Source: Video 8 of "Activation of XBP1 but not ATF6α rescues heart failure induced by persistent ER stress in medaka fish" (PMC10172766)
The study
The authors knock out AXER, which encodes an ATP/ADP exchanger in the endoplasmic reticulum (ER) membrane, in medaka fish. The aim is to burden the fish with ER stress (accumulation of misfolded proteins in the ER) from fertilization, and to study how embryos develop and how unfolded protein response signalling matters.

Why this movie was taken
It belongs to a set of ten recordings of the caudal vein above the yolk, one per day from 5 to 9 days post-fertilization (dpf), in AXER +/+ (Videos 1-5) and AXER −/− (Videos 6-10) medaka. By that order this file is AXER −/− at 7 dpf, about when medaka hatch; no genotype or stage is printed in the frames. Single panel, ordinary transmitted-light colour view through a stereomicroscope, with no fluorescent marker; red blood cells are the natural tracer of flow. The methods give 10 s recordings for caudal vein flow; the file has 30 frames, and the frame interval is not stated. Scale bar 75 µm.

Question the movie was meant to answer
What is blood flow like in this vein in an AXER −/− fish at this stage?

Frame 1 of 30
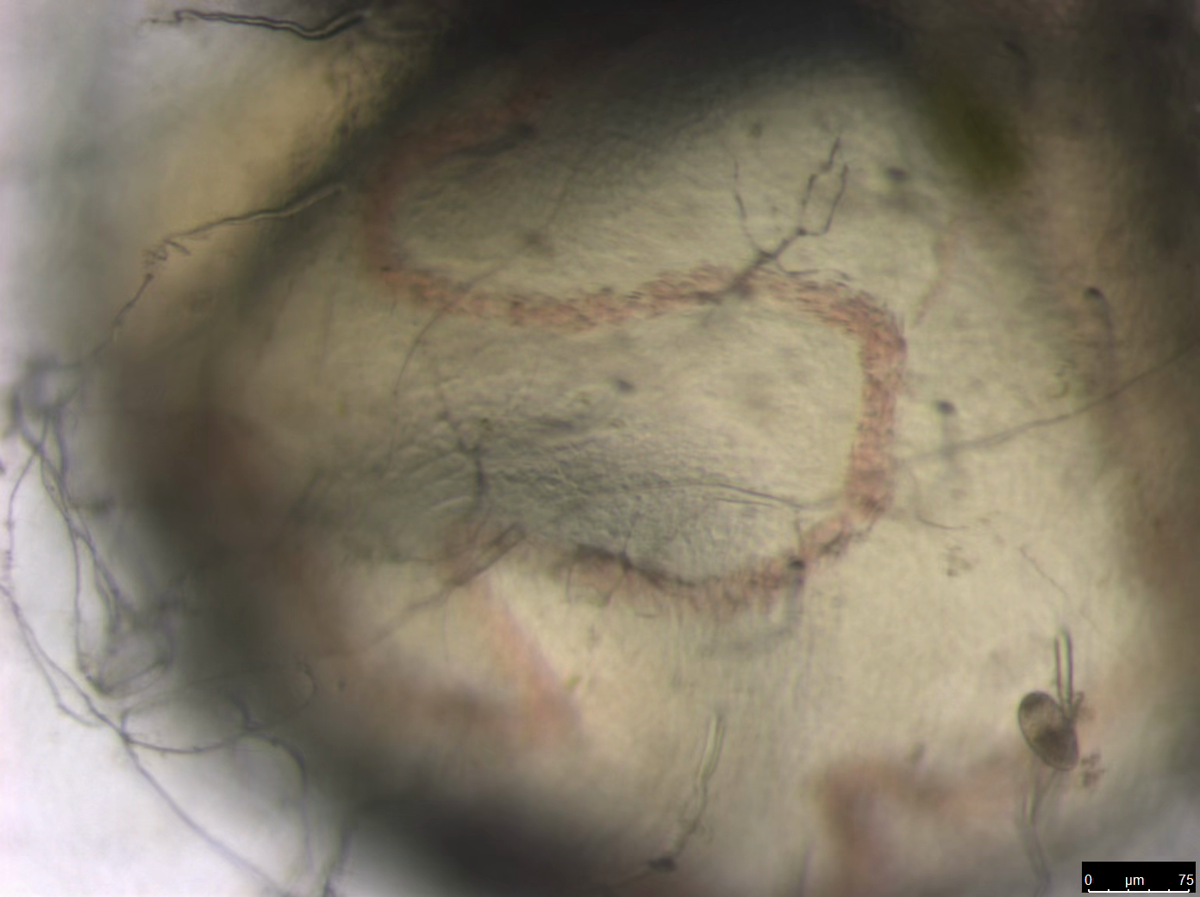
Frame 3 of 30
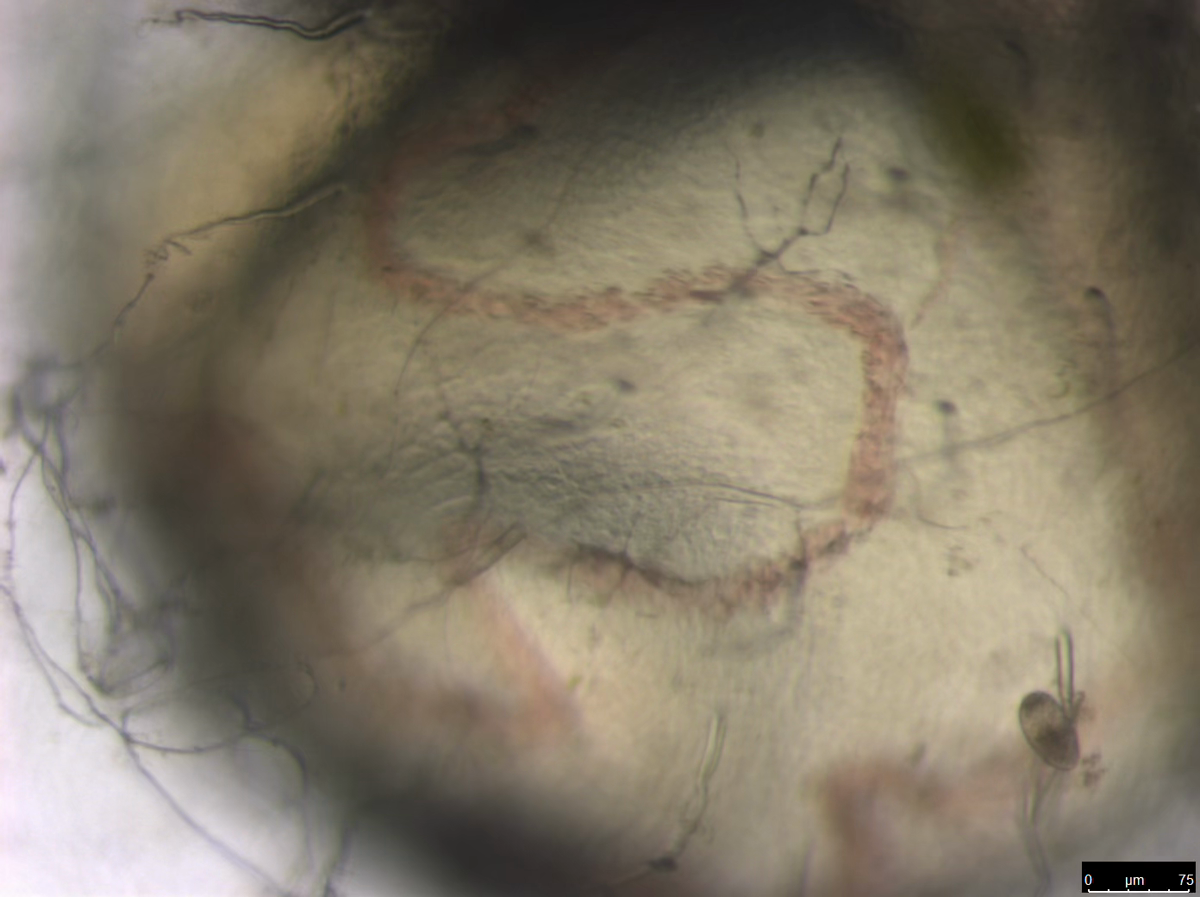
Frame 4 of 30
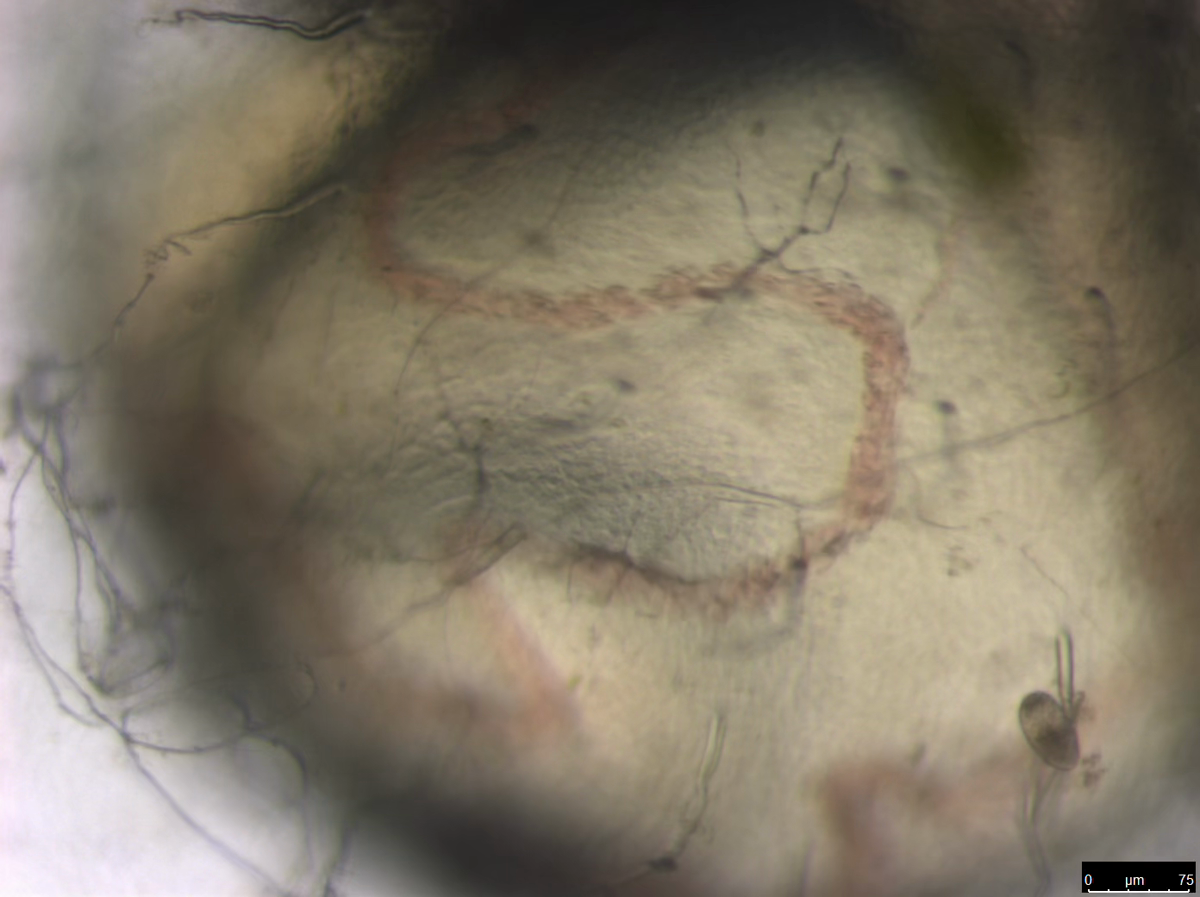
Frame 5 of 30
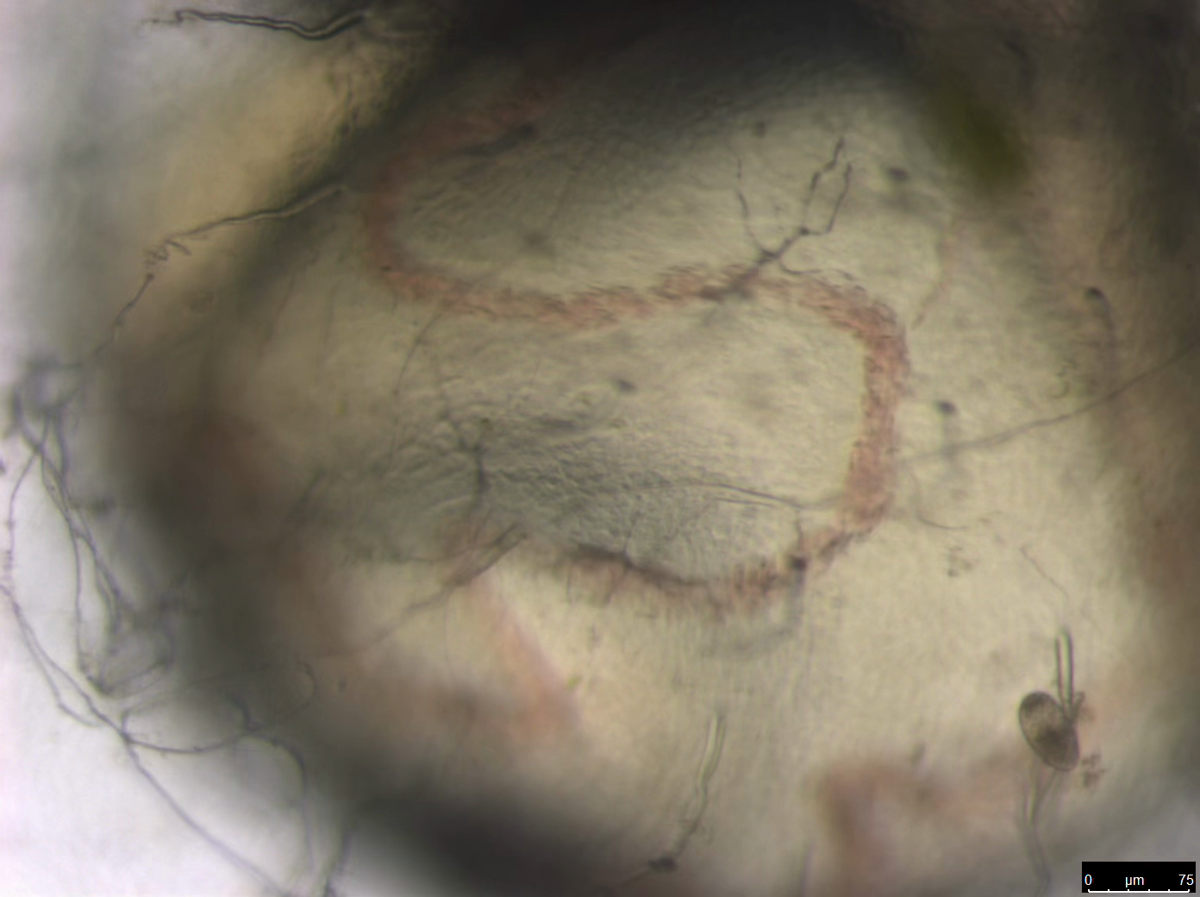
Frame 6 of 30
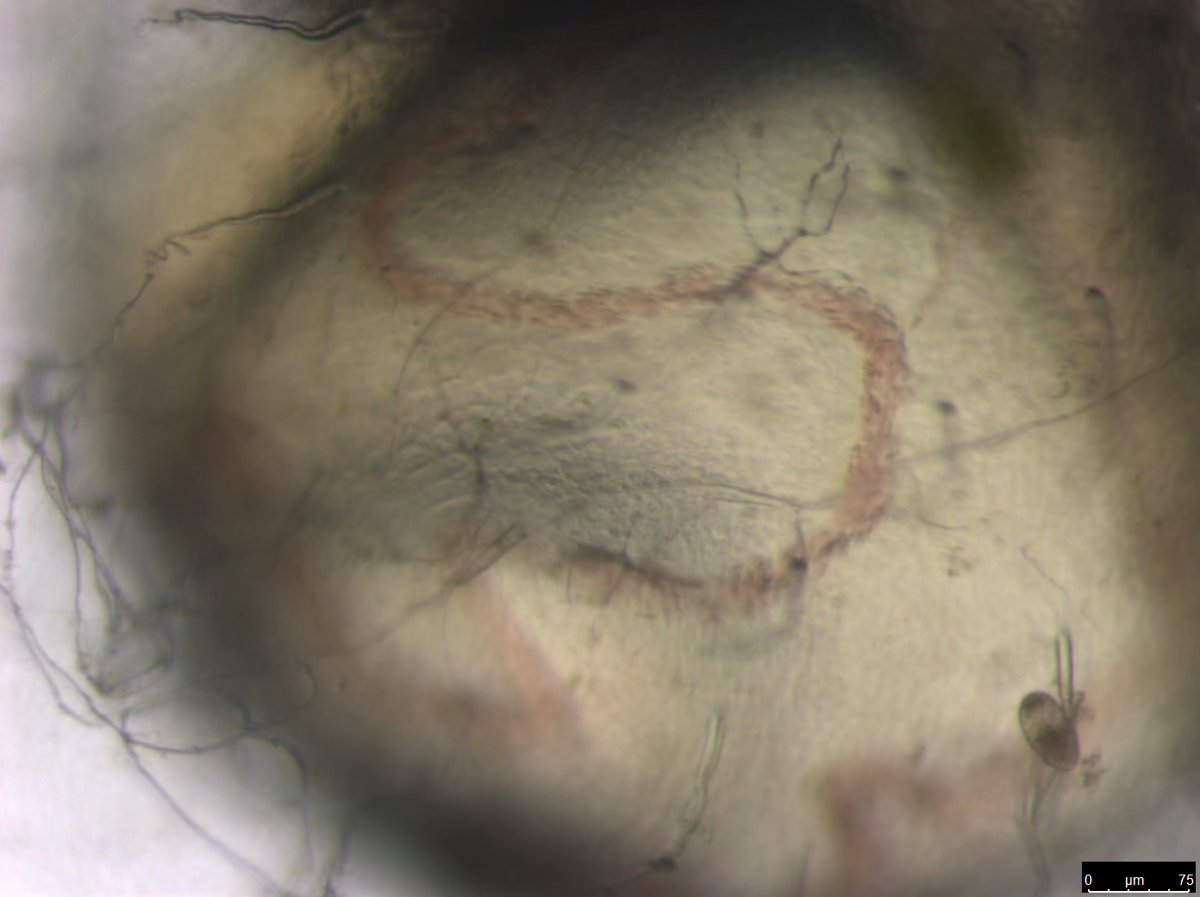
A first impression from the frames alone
Very slow but continuous one-way venous flow in an open vein full of red cells. Seen: matching clumps advance about 2-4 µm per frame, 80-100 µm over the file, without a stop or reversal, while the lumen keeps its width and filling. Inference: the defect lies in driving pressure or resistance and not in red cell supply or collapse of this vein. A plentiful but nearly stagnant column is unusual, because severe anaemia or local occlusion would be expected to thin the column or hold it back on one side. It may be a late stage of circulatory decline, but that rests on one recording per presumed day. The speed of 8-10 µm/s holds only if the file spans 10 s.

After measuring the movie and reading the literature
Sluggish but steady vein flow in mutant fish
In one 7-day AXER-mutant medaka the yolk vein stays open and filled with red cells while the blood creeps forward at about one fifteenth of the per-frame speed in one normal fish of the same age, a slowing the source paper already reports and ascribes to heart failure.

What cannot be tested comes first: this file holds no measure of stroke volume, pressure or haematocrit, and no second mutant recording at 7 dpf exists. The movement is seen; its cause is inferred.

The first reader saw the movement correctly. In this one movie, 29 of 29 frame pairs advance by 3-6 px over the straightened vein, with unbroken forward streaks. At 0.75 µm per pixel the mean advance is 2.5-3.5 µm per frame, 73-102 µm in all. Shuffling the frames abolishes the match. One amendment: flow is up to about twice as fast in frames 3-6, then steady.

The slowing is real against the movies opened. The one wild-type at 7 dpf moves 60-65 px per frame, the mutants at 5 and 6 dpf 49-51 and 39-43, and the mutants at 8 and 9 dpf 0-1 and 0. The fast peaks are weak (r 0.17-0.39) but well above shuffled nulls. A shorter frame interval is unlikely, because oscillations that I take for heartbeat occur at similar rates per frame in all six movies. Aliasing remains possible, so the quoted 8-10 µm/s is not established.

The interpretation is partly supported. The column is continuous, its width is stable within the file, and its optical density equals the control, which speaks against collapse and marked anaemia. Against the reading of a normal vein, the column is 12-17% narrower than control by redness and 22-33% by optical density. That is too little to be an obvious cause of a 15-fold slowing, but resistance, compression by effusion or obstruction out of view are not excluded. Nor is a full, slow column unusual in heart failure: the zebrafish heg1 mutant shows slow flow with red cells accumulated in the vein.

The paper already reports this. It states marked slowing from 7 dpf and arrest by 9 dpf, and Fig S2 identifies this file as −/− at 7 dpf. Fig 7B maps slowed red-cell velocity at 7 dpf, restored by XBP1(S) but not ATF6α(N), and Fig 7C shows weakened signals in both chambers. A short ventricle, long atrium, raised beat rate and effusion complete its heart-failure case. I put low cardiac output as the main cause at about 85%. What is left as new is a per-frame speed and a red-cell density at control level in one fish, which is of little interest on its own.

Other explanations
1. Shorter frame interval in this file (about 3%). Against: same frame count and size; local oscillations, taken as heartbeat, at 0.24-0.32 cycles/frame in 5 of 5 other movies and 0.28-0.29 here. Not excluded: aliasing, and the oscillation was never identified as the heart by image.

2. Resistance, obstruction or compression by effusion out of view (about 10% as main cause, more as contributor). For: a full column would also result, the paper reports effusion (measured at 8 dpf), and the column is narrower than control. Against: weak chamber signals in the paper.

3. Narrowing of this stretch itself (about 3% as main cause). For: 12-33% narrower. Against: width alone differs far less than the 15-fold drop in speed, and a local stenosis is not seen.

4. Anaemia as cause (under 3%). Against: optical density and peak redness not below V3. Haematocrit not measured; a narrower column means total red-cell content may be lower.

5. Heart stopped with residual drainage (about 4%). For: flow decelerates after frames 3-6. Against: persistent oscillation, steady flow afterwards, beat rates in the paper.

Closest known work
PMC10172766 (source, opened): same movie, genotype, stage and conclusion, with a velocity map and genetic rescue. Differs only in not giving a per-frame speed or vein filling.

PMC7696531 (opened): zebrafish heg1 mutant, nearest other paper. Same: enlarged failing heart, effusion, slow flow, red cells accumulated in the posterior cardinal vein. Differs: species, gene, slow rather than raised heart rate, thrombosis.

PMC9231182 (abstract seen in search, not opened): toxicant-treated zebrafish with pericardial edema and reduced flow velocity.

Left as new: only per-frame numbers for one fish.

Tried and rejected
Drift, duplicate frames and refocusing rejected as causes in V8. V9 shifts abruptly near frame 22 and was analysed only to frame 22. The first displacement search saturated at 60 px for V3 and was extended. Fast-movie peaks are weak (r 0.17-0.39) but exceed frame-shuffled nulls (at most 0.08) and have no rival peak above 0.05; aliasing beyond the searched range is not excluded.

Normal calibre rejected after the threshold test. A narrower column at 8-9 dpf as a later step is also not secure: V10 equals V8 by an absolute threshold (28.5 against 27.8 µm) but is narrower at half-maximum (20.2 against 24.8).

µm/s rejected: 10 s would give about 7-11 µm/s; reading the rhythm as an unaliased beat near 95/min would give about 5 s and twice that speed. The frames 3-6 surge coincides with a movement at the upper yolk edge, cause unresolved.

